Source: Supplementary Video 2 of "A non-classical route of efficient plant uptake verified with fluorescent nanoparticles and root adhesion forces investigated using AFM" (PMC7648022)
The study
The authors spray tomato plant roots with fluorescent copper selenide (Cu2-xSe) nanoparticles carrying either a hydrophobic oleylamine coating or a hydrophilic chitosan coating, and compare how the two behave in the plant.

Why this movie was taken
It is the 3D confocal view of root tissue treated with the chitosan-coated particles; Video 1 is the counterpart for the oleylamine-coated ones. The file carries no treatment label, so this match rests on the video number and the text. In the described protocol, roots of tomato plants were sprayed with 1 mL of particles at 300 ppm, excised after 1 h, washed, fixed, dehydrated and cleared in glycerol. Single panel. Blue is light collected at 410-480 nm after 405 nm excitation, the channel used for the particles' own fluorescence; no other stain is described. The tissue is fixed, so the 27 frames are not a time course; they are probably successive focal planes, but the paper does not say so or give the step size. Scale bar 20 µm.

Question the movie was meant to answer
Is particle fluorescence detectable within the root tissue, and if so, where?

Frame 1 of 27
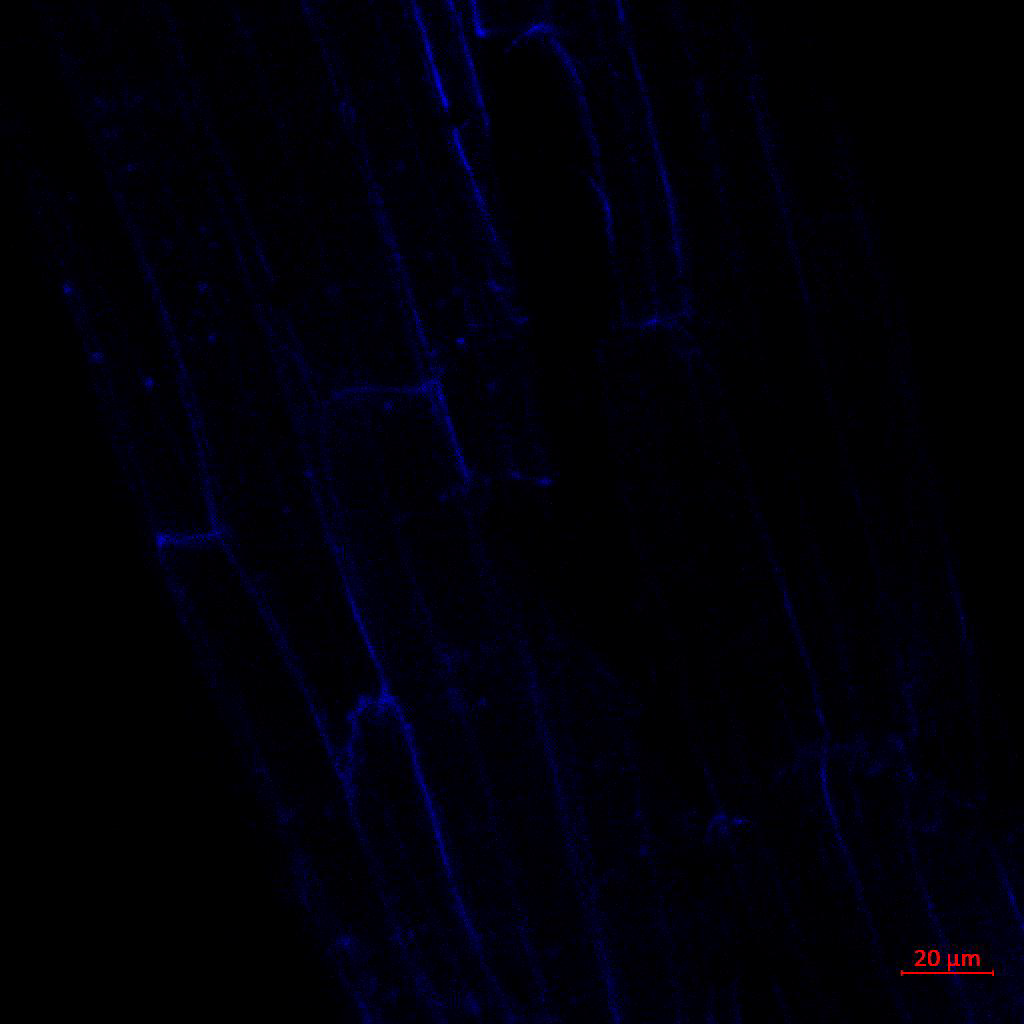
This is a fixed tomato root, about 165 µm across, seen as files of long cells that had elongated along the root axis; cross walls divide the files, and many cells are only about 10-25 µm wide. In a living root, water and solutes move inward through the porous, pectin-rich walls (the apoplast) or from cell to cell across membranes and plasmodesmata (the symplast). In tomato the wall route meets barriers at two depths: a lignin cap in the exodermis, just beneath the epidermis, and the endodermis's Casparian strip [PMC11757151]. The experiment asks where chitosan-coated Cu2-xSe particles lie along these paths an hour after spraying. Chitosan is hydrophilic and usually positively charged, so it could plausibly bind the acidic pectins of the wall.

In this plane the signal follows the cell outlines, strongest along some inner side walls and at cross walls, while most cell interiors are nearly dark. Small puncta lie from the near edge to the central files and could be particle clusters. This pattern fits particles held in or against the walls, but one optical section cannot separate wall from adjoining membrane or cytoplasm. Wall phenolics such as lignin and suberin also fluoresce in the blue, and aldehyde fixation can add to that [PMC7288016], so without an untreated root the outlines alone do not prove uptake. The long dark gap between central files is darker than the neighbouring lumens; whether it is a cell lumen or a space is unclear.

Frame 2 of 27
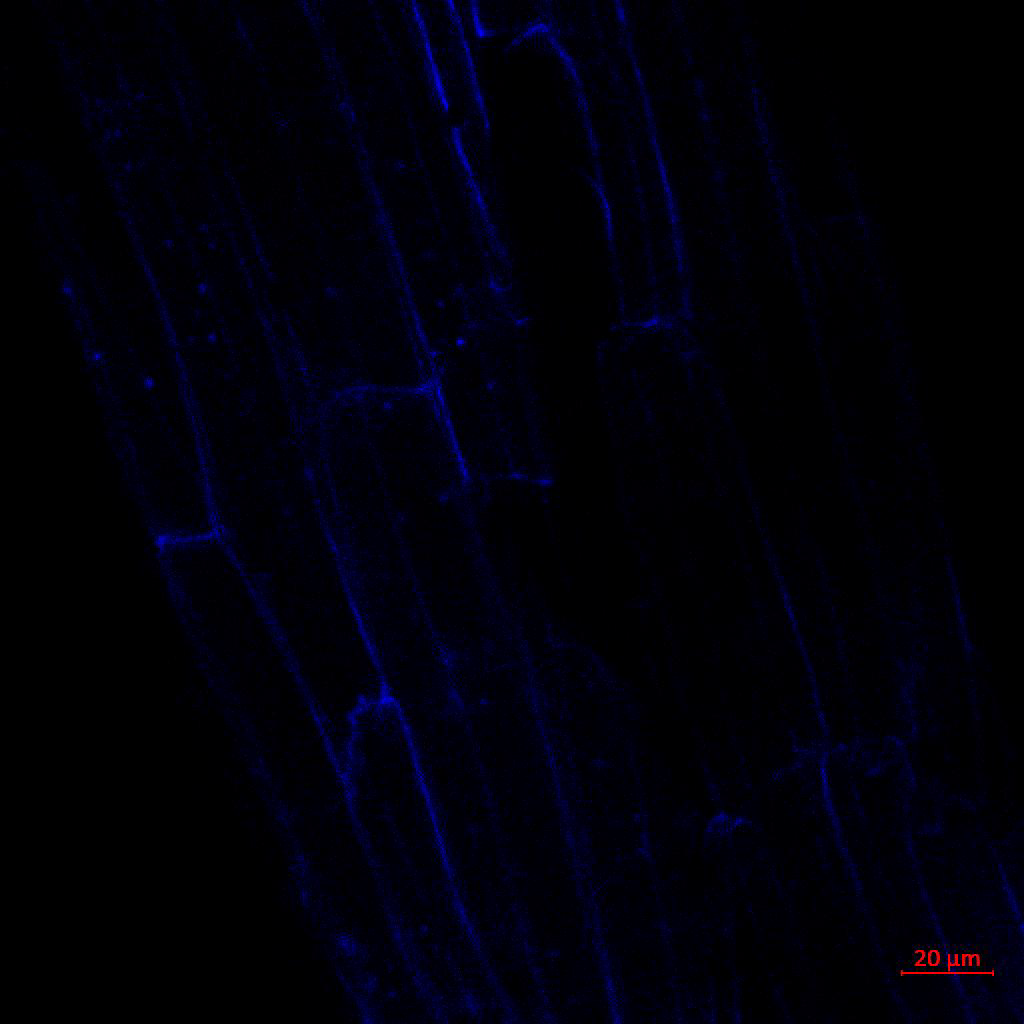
Nothing is moving in this fixed root, and this frame shows the same optical section again: the walls stay within about 0.1 µm of their first positions and no structure appears or disappears. Two passes over one plane are useful here, because whatever recurs is part of the root and whatever differs is mostly noise.

The middle-file cell has a rounded upper corner, its outline running beside its neighbour's rather than merging with it, just as in the first frame. That could be a small intercellular space where walls part, or a protoplast pulled back by dehydration; the second would put some signal on membrane or cytoplasm rather than wall.

Puncta in the outer files and near the central cross wall recur at the same positions, so they are real fluorescent bodies rather than noise. They could be particle clusters or autofluorescent deposits. Most cell interiors stay nearly dark, giving no sign of bulk entry into the lumens here.

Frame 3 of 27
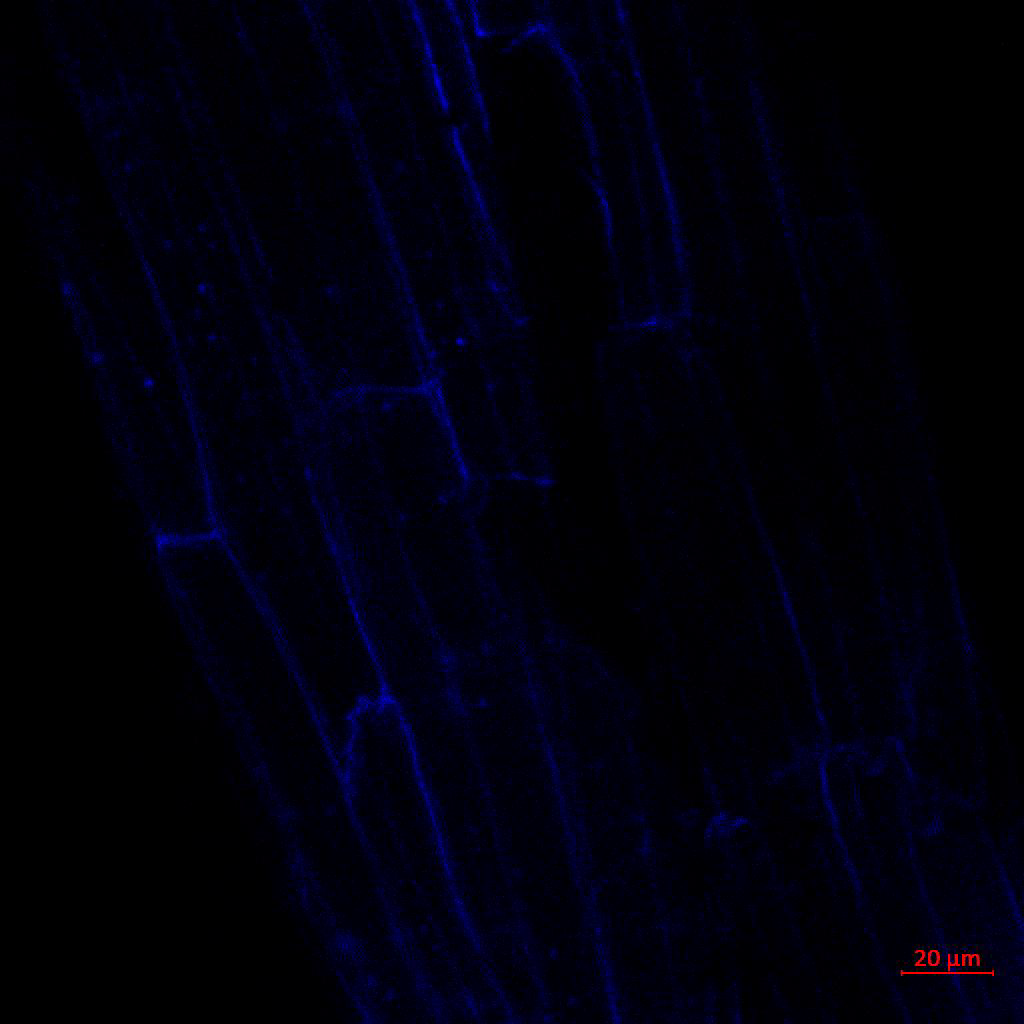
The fixed root is unchanged: the middle-file cell's rounded shoulder and the cross wall beside it are both still present, at nearly the same strength, so this frame gives no sign of a step in depth.

Nearer the root's edge, one cell's end is crumpled where its neighbours' straight side walls meet it, and it has kept the same folds in all three frames so far. A thin end wall or membrane that buckled as the cell lost turgor, probably during fixation and dehydration, could look like this, so signal there may follow shrunken cell contents as well as wall.

The outermost boundary on this side is fainter and more diffuse than several inner walls. In Arabidopsis roots, positively charged polymer particles sheathed the surface instead of passing inward [PMC9712430]; no such bright sheath shows here. Washing could have removed surface particles, or the surface may be tilted in this section, but wall autofluorescence could also produce bright inner walls without particle entry.

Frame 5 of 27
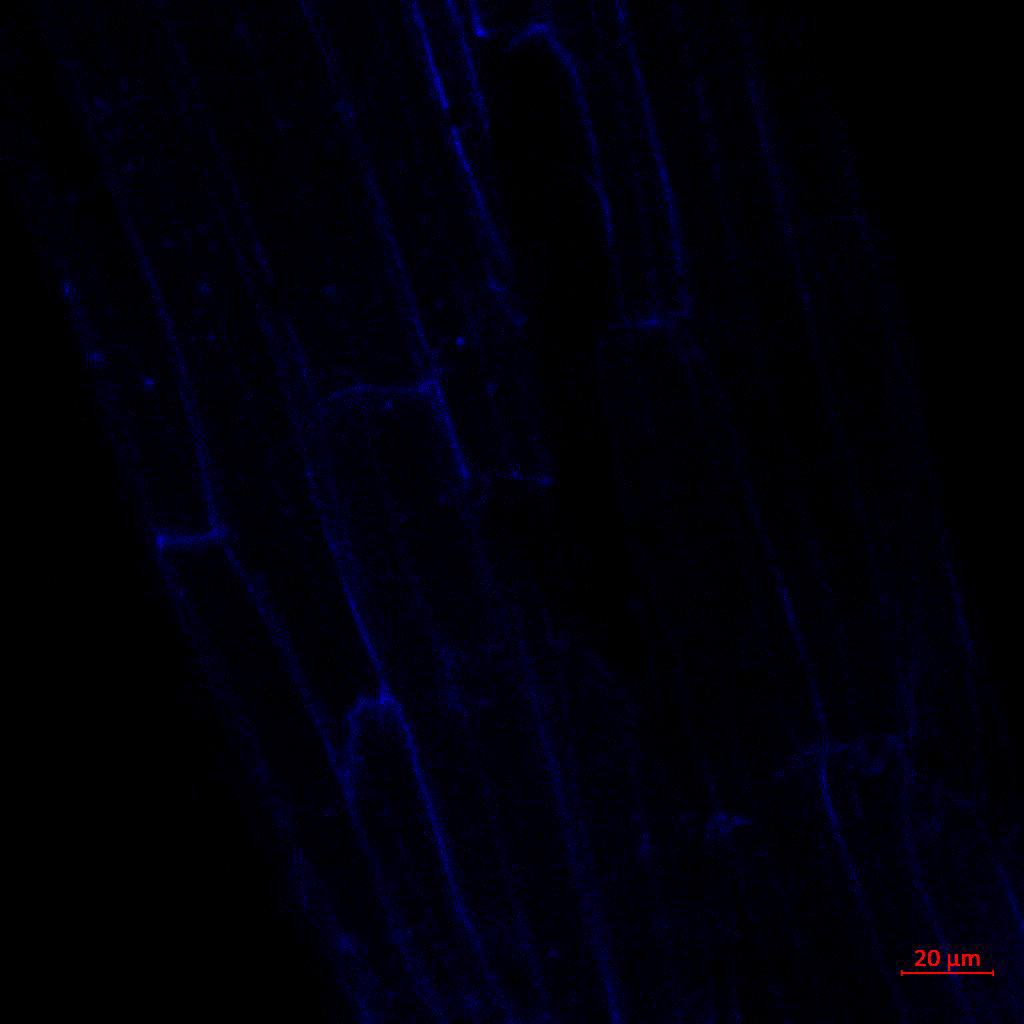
The root stays fixed and its structure is the same, though this frame is softer and dimmer overall. The crumpled cell end near its edge looks like a smoother arch, its folds blurred along with every other fine line, while the two ends of the arch still meet the neighbouring side walls. The loss of crispness across the whole field means the smoothing says nothing about how the folds run in depth. A thin end wall slackened by turgor loss still fits, as does a shrunken protoplast lying against it.

The middle-file cell's rounded shoulder is close to the noise for the same reason.

Puncta in the outer files weaken with the walls and keep their places. That says nothing about particle loss in dead tissue. Lumens remain nearly dark, so the picture is still one of fluorescent cell borders with scattered small bodies.

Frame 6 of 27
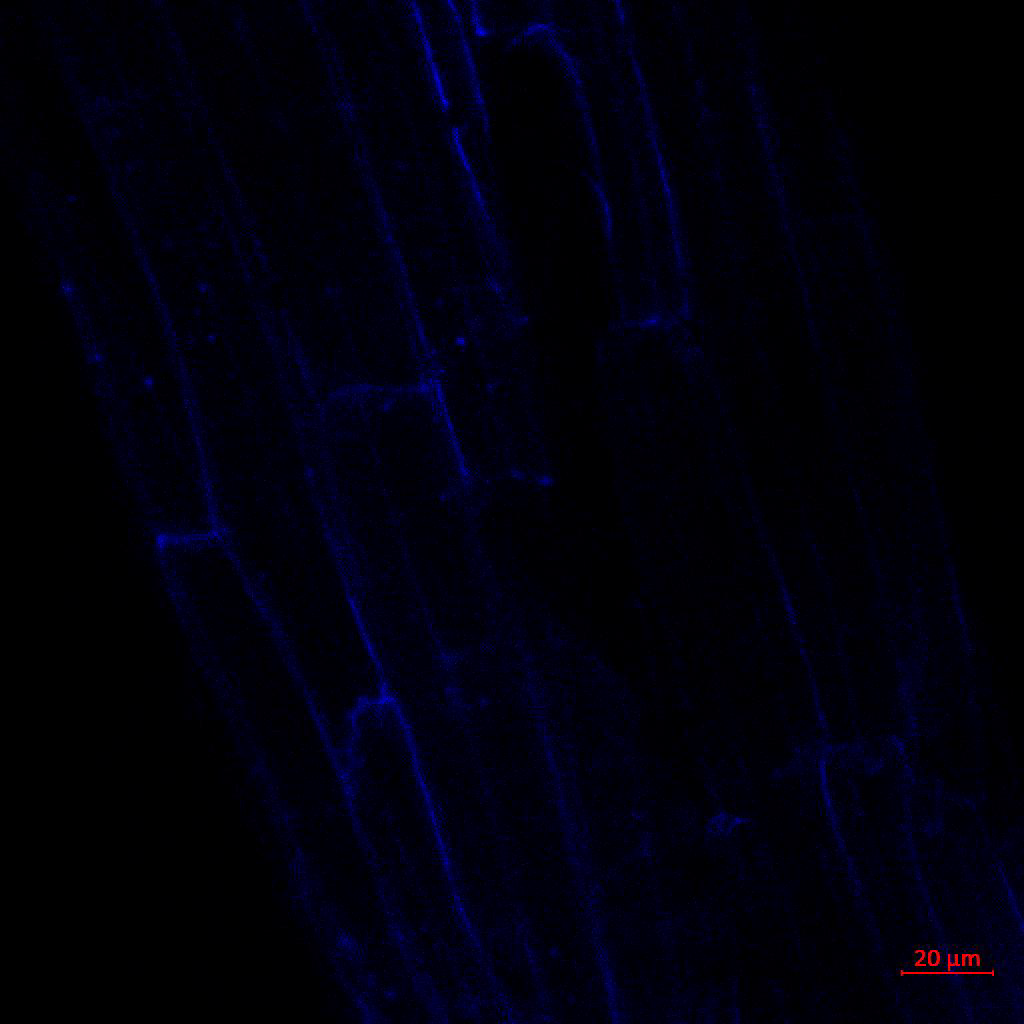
The fixed root again shows the same section. The middle-file cell's cross wall and the side wall it joins keep their places and relative strength, and the arched cell end near the root's edge is stepped once more as the frame regains sharpness. The steps are therefore a standing feature of that cell end, as a slack end wall or a shrunken protoplast against it would give.

One strongly fluorescent side wall beside the dark gap has a clear break about 4 µm long, present in the earlier frames too, where the signal falls to a small fraction of that on either side. The wall's two parts are slightly offset across it. The wall may bend out of plane there, end at a junction with another cell, or carry less fluorescent material; a thin pit field is possible but unproven. The punctum near the central cross wall persists, and lumens remain nearly dark, so nothing here newly supports entry into cells.

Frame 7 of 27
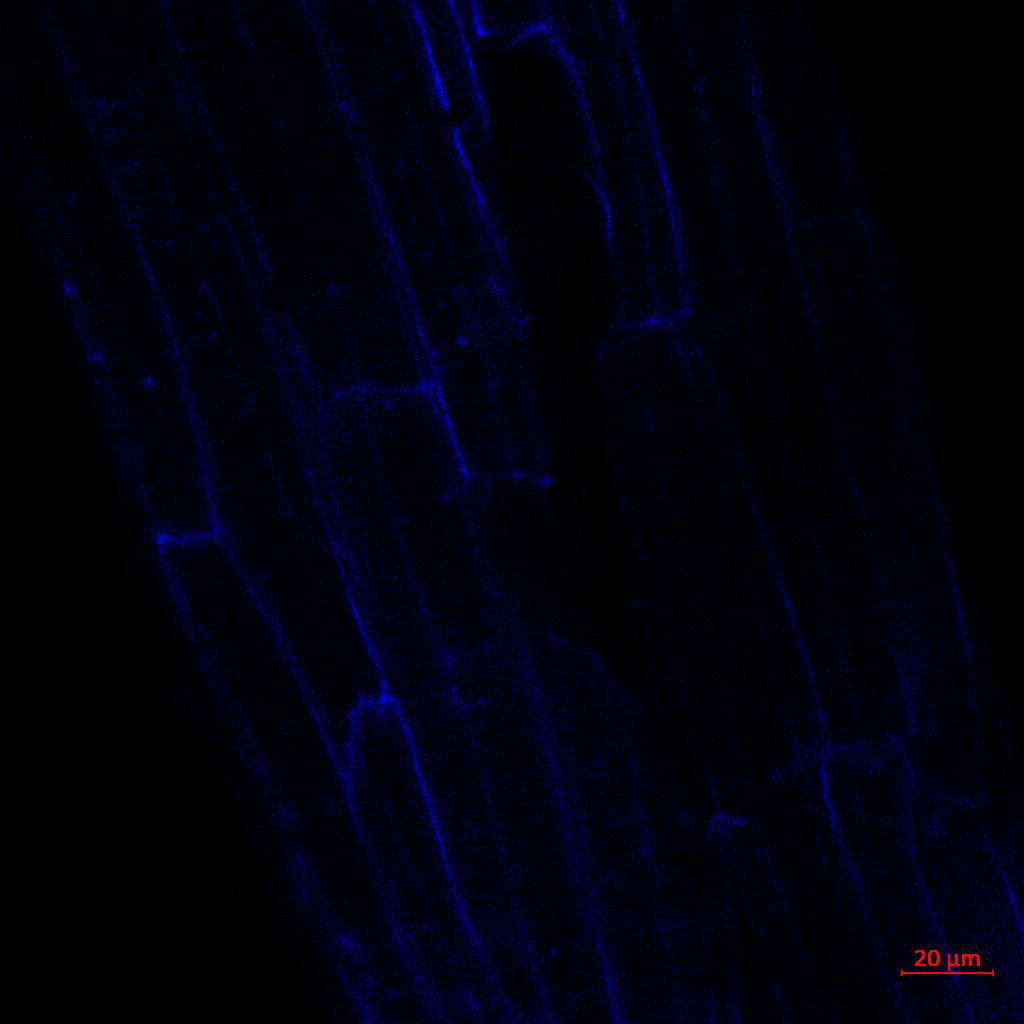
The fixed root keeps its layout, which directs attention to a detail beside the dark gap. Its curved boundary is made of two pieces: the lower one begins as a short spur inside the gap and then runs down beside and below the upper one. The same spur is visible in the earlier frames, so it is a lasting part of the tissue rather than something this frame reveals. Two layers that lie side by side could produce this, such as a wall and a retracted protoplast, or two adjoining walls; a simple fold is also possible.

The arched end near the root's edge is still stepped and the break in the other side wall by the gap persists, so both are real structure. The puncta at the edge and in the outer files hold their positions at slightly varying brightness. Lumens remain nearly dark.

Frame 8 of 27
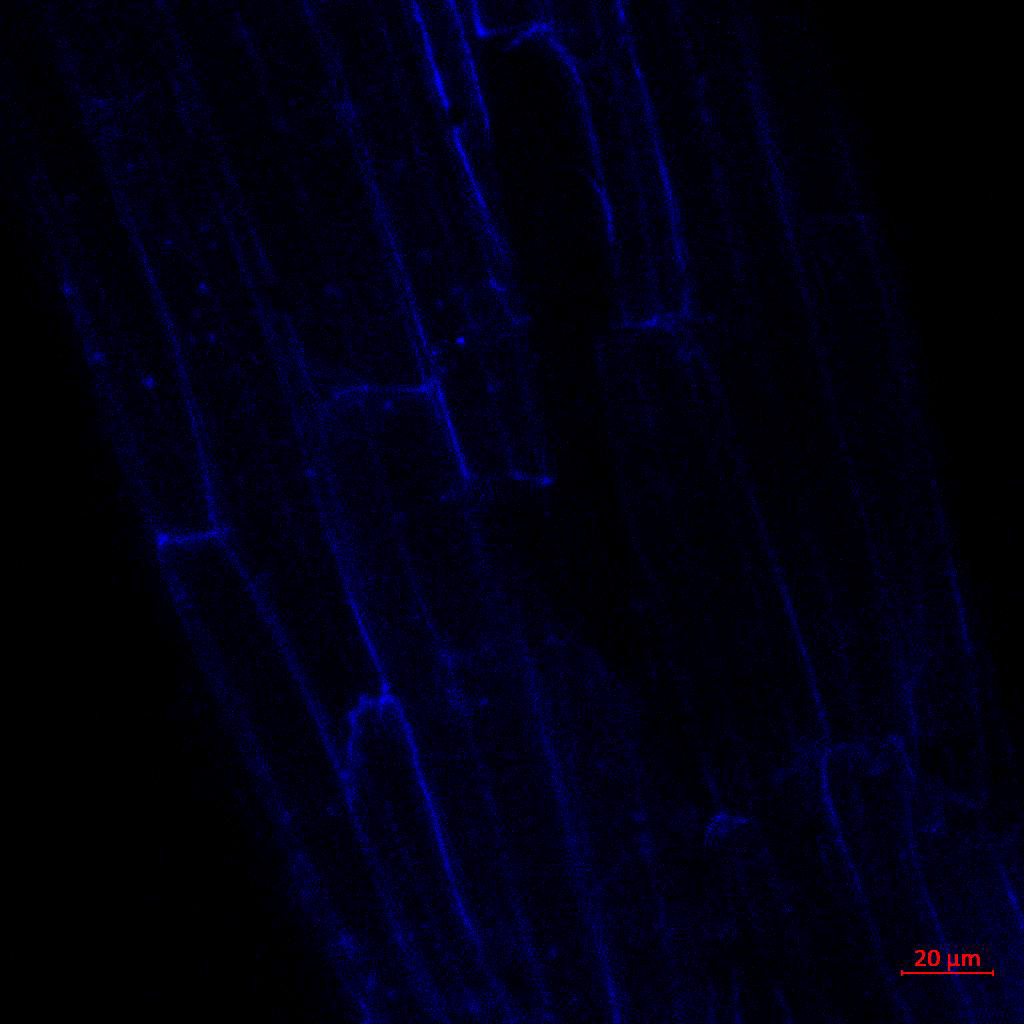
The fixed root shows no activity; this frame is simply brighter than the earlier ones, in walls and cell interiors alike. The dark gap brightens together with the lumens while the area outside the root stays black, so the extra signal is a haze spread through the tissue, probably out-of-focus light or a change in image level. It should not be read as particles entering lumens.

A punctum lies about 3 µm below the middle-file cell's cross wall, within the cell's outline, where it also lay in the earlier frames. A body inside the outline is not necessarily in the lumen: it could sit in the thin cortical cytoplasm or on a wall just above or below this plane. Particle clusters, plastid remnants and phenolic deposits all remain possible.

The spur inside the dark gap's curved boundary is still there, so its two pieces remain separate. The arched cell end keeps its stepped outline through the haze.

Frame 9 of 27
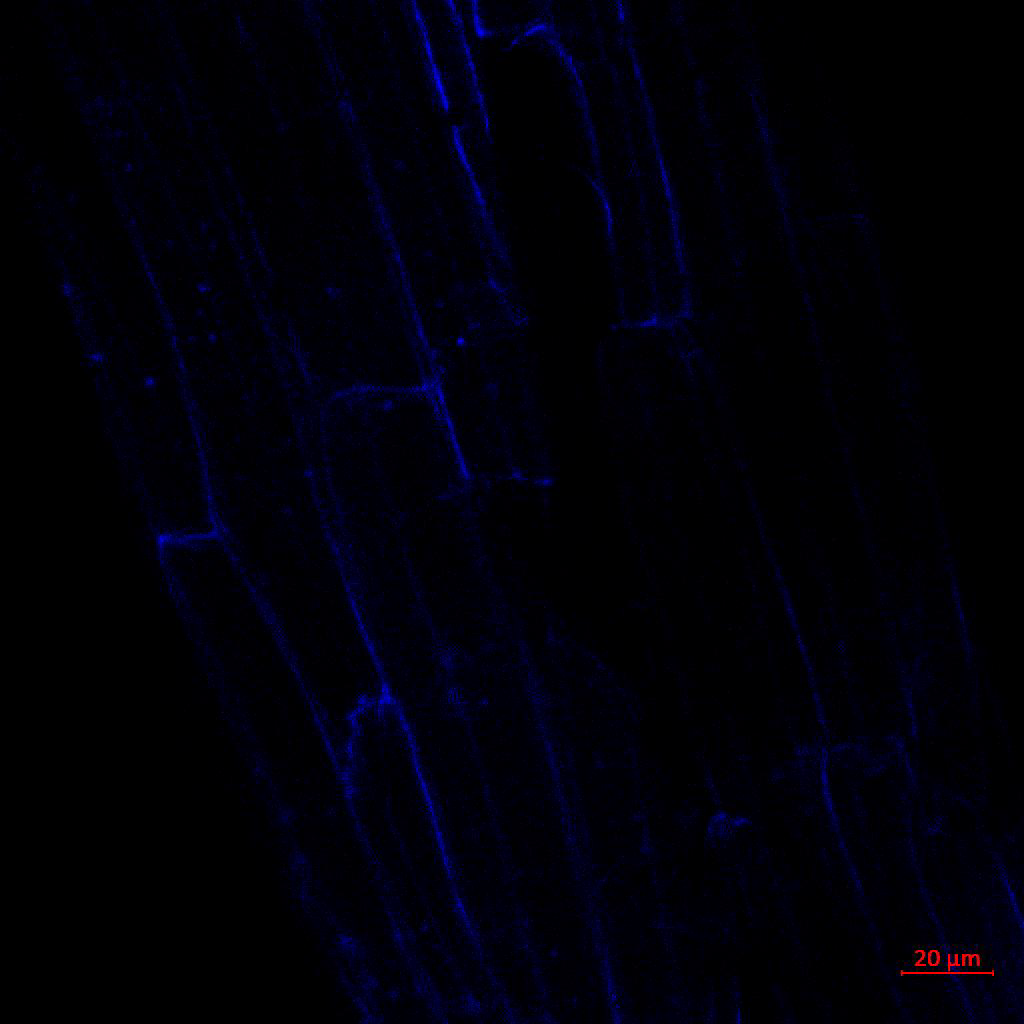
The fixed root returns to a crisp, low-haze view that resembles the first frame more closely than the one just before. A steadily advancing focal series would not do that, so the movie appears to revisit one section of the root rather than step through it.

With the haze gone, the middle-file cell is well outlined: its cross wall curves through the rounded shoulder into its own side boundary, with a second line outside it where the neighbouring file lies. Two layers separated by a narrow gap would look like this, either adjoining walls around an intercellular space or a protoplast drawn off its wall.

The curved boundary beside the dark gap keeps its inner spur, so overlapping layers or a fold remain equally likely. In the cell with the arched end, a faint line runs inside its strong side wall, perhaps a retracted protoplast surface or a wall at another depth. The puncta persist, and lumens are again nearly dark, so the signal still favours cell borders without identifying particles.

